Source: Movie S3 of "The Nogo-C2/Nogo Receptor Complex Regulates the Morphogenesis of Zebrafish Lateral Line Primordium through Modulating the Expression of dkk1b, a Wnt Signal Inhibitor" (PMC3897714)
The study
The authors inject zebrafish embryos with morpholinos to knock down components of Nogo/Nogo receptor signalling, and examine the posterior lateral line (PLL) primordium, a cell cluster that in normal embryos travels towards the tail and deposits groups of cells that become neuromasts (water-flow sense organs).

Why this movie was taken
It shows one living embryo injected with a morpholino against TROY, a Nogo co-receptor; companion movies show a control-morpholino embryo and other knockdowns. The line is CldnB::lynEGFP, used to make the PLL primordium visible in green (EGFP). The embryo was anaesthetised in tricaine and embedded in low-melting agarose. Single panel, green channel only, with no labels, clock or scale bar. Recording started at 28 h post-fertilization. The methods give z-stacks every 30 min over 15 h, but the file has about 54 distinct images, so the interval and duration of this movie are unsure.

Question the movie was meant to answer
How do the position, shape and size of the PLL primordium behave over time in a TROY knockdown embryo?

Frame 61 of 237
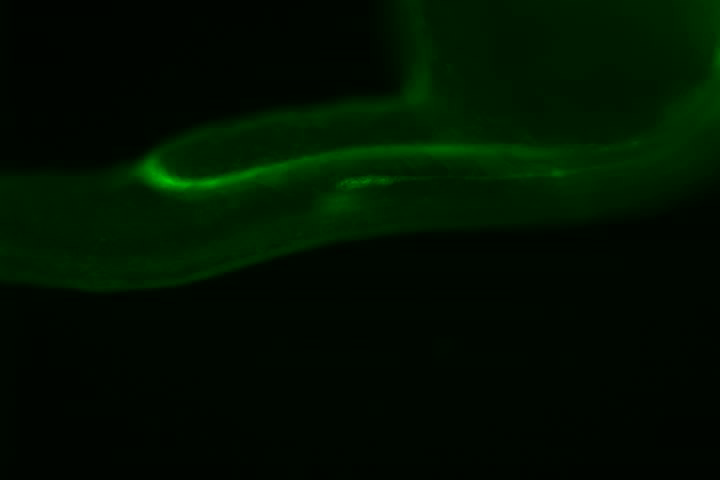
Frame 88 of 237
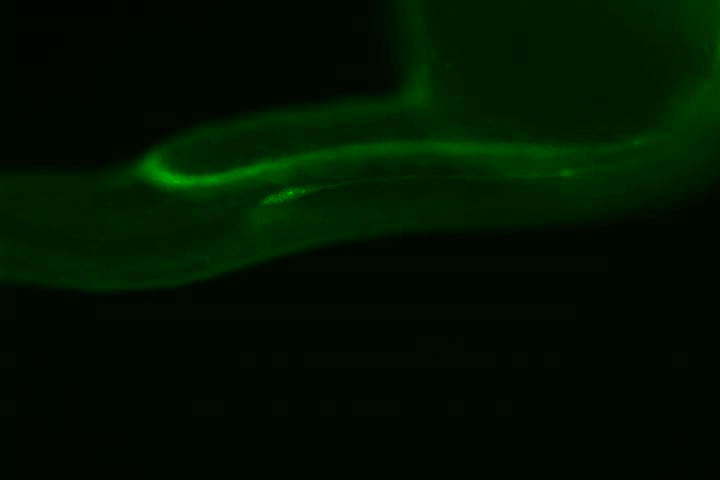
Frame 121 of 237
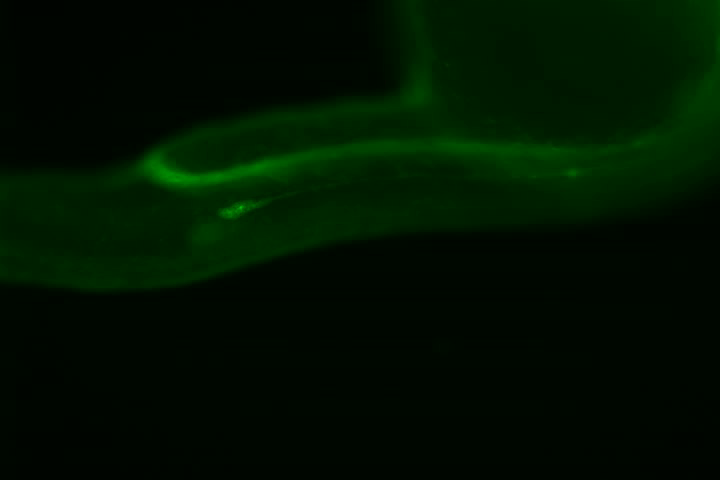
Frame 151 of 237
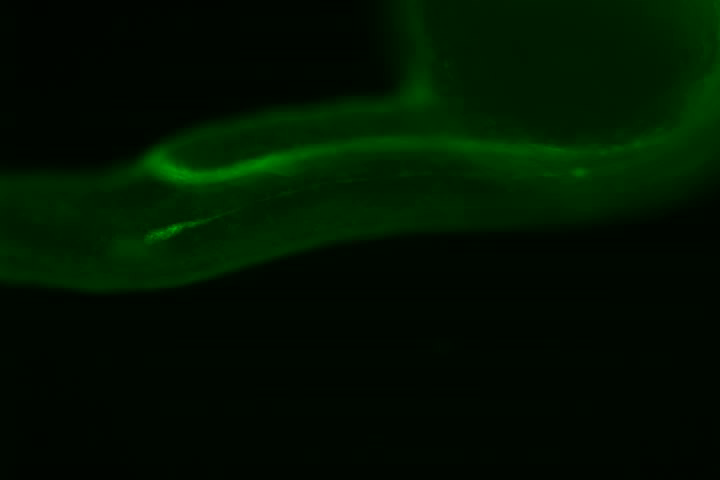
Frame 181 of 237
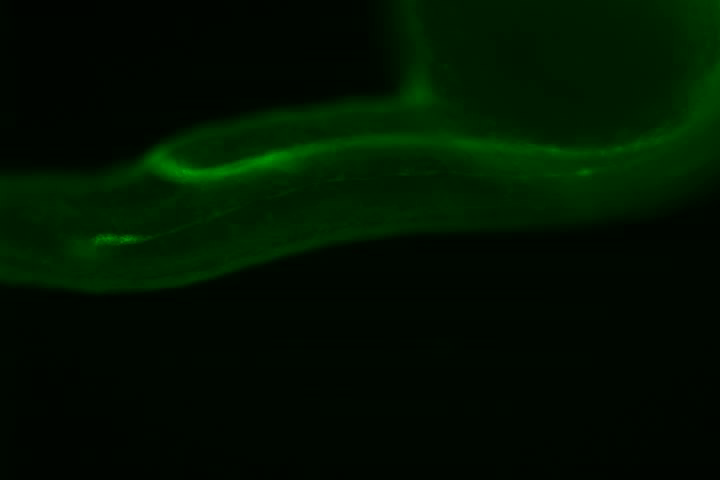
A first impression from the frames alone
The primordium crosses the entire yolk extension without leaving a new cell cluster. Seen: the group travels from the yolk ball into the tail, and only a thin, broken strand lies behind it. No compact cluster appears between knot and primordium. Earlier notes record that the companion control leaves a second cluster near the middle of the yolk extension. Established: deposition normally occurs when a mature trailing rosette slows and leaves. Inference: TROY knockdown may leave too few cells or too few mature rosettes to reach the deposition step, while the guidance machinery still works. General developmental delay, morpholino toxicity or ordinary variation between embryos could also explain it.

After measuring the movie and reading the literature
Small primordium skips a drop-off, then starts one
In the one TROY-knockdown fish filmed, the small travelling cell cluster crosses the whole yolk extension without leaving a visible sense-organ precursor and begins to split only in the tail, which fits the neuromast loss the paper already reports.

This rests on one TROY morphant, with no replicate and no mutant, so the cause is untested.

The posterior lateral line primordium normally leaves clusters behind as it moves tailward. In the TROY movie one knot already sits near the rear of the yolk ball. Along the straightened path it is the only stationary compact object, and the primordium passes the whole yolk extension leaving a thin beaded strand. A compact-blob filter gives the knot 21-28 and the gap 10 or less; a copied knot placed at seven gap positions scores 15-19. The observation is confirmed for knot-strength deposits. Half-strength ones could be missed.

The gap occurs in 1 of 1 TROY embryo and 0 of 3 companions, which all leave a cluster there. TROY spacing is the longest by two rulers: 1.9 against 0.75 yolk-extension lengths in control, 3.6 against 1.3 body widths (derived). The order of the other morphants changes with the ruler.

At the end the TROY primordium separates into two lobes in the tail. The next deposit therefore looks late rather than lost, though it is not seen to finish. The bright area is 0.5-0.7 of control. Speed is 1.04 of control, with a wide range (21.2-31.5 against 23.9-26.4 px per image). A small primordium needing longer to release a rosette fits this, but cells are not resolved.

Several measurements count against a simple size rule. With yolk-extension scaling, Nogo-C2 is smaller than TROY yet spaced more closely, and p75 is larger than control yet spaced more widely. The TROY primordium in Figure S6 looks about control-sized. Figure 7A suggests TROY moves slightly slower than control over 120 min (about 0.87 by eye), as the text says, so the movie's unslowed speed is weak evidence.

The paper already makes the main claim: neuromast loss with two TROY morpholinos, smaller primordia, one or no rosette, and reduced Fgf targets with normal chemokine-receptor patterns. Figure S3D pictures a morphant whose first trunk neuromast lies behind the yolk extension; Figure 2C pictures one with a neuromast above it. The gap in Movie S3 is not described in the passages read. The nearest opened paper, on Lpar2b (PMC5812253), shows the same behaviour: small primordium, normal speed, slower deposition. Insm1a morphants are similar with erratic spacing (PMC5539400). What is left is one live example of a reported phenotype, so interest is low.

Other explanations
1. Ordinary variation between embryos or general morpholino effect (about 25%). For: n=1 per condition, and Fig. 2C shows a TROY morphant with a neuromast above the extension. Against: control MO 55 of 55 embryos keep 13-18 neuromasts; a splice-blocking TROY MO also loses neuromasts, and its pictured embryo has the same gap; a reporter with a mismatched target stays on; little TUNEL. No mutant.
2. General developmental delay (about 5%): primordium speed is not reduced in this movie, though Fig. 7A suggests slightly slower. Embryo stage was not measured.
3. Faint or hidden deposit (about 8%): full knot-strength spots are recovered but half-strength ones are marginal, and haze grows near the knot late. The opposite-side line could not be read.
4. Display, compression or splicing artefact (under 2%): the kymograph is continuous.

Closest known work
PMC5812253 (Lpar2b; opened) is nearest: smaller primordium, fewer rosettes, normal migration speed, slower deposition (controls leave L2 and L3 in 6 h, morphants one). Differs in gene and pathway, and in having quantified groups.
PMC5539400 (Insm1a; opened): smaller primordium, fewer rosettes and neuromasts, erratic positions; also migration defects.
PMC3897714 (source; opened): same TROY morphants, counts at 72 hpf.
PMC3653559 (Lef1/Dusp6, spacing): could not be opened. Aman 2011: not opened, known only as cited in a check.
Left as new: only the live view, in 1 embryo, of a TROY-morphant primordium skipping this deposit.

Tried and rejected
Distinct images from raw frame differences over-counted because of codec key frames; replaced by 12.5-frame steps. Ridge-integrated profile gave broad false bumps near the yolk edge; replaced by a compact-blob filter with spike test. Mid-band search for deposits on the out-of-focus opposite side was inconclusive. A smooth trend of spacing with size across the four embryos was dropped: rank order depends on the ruler. Microns were not used: no scale bar, zoom unknown.

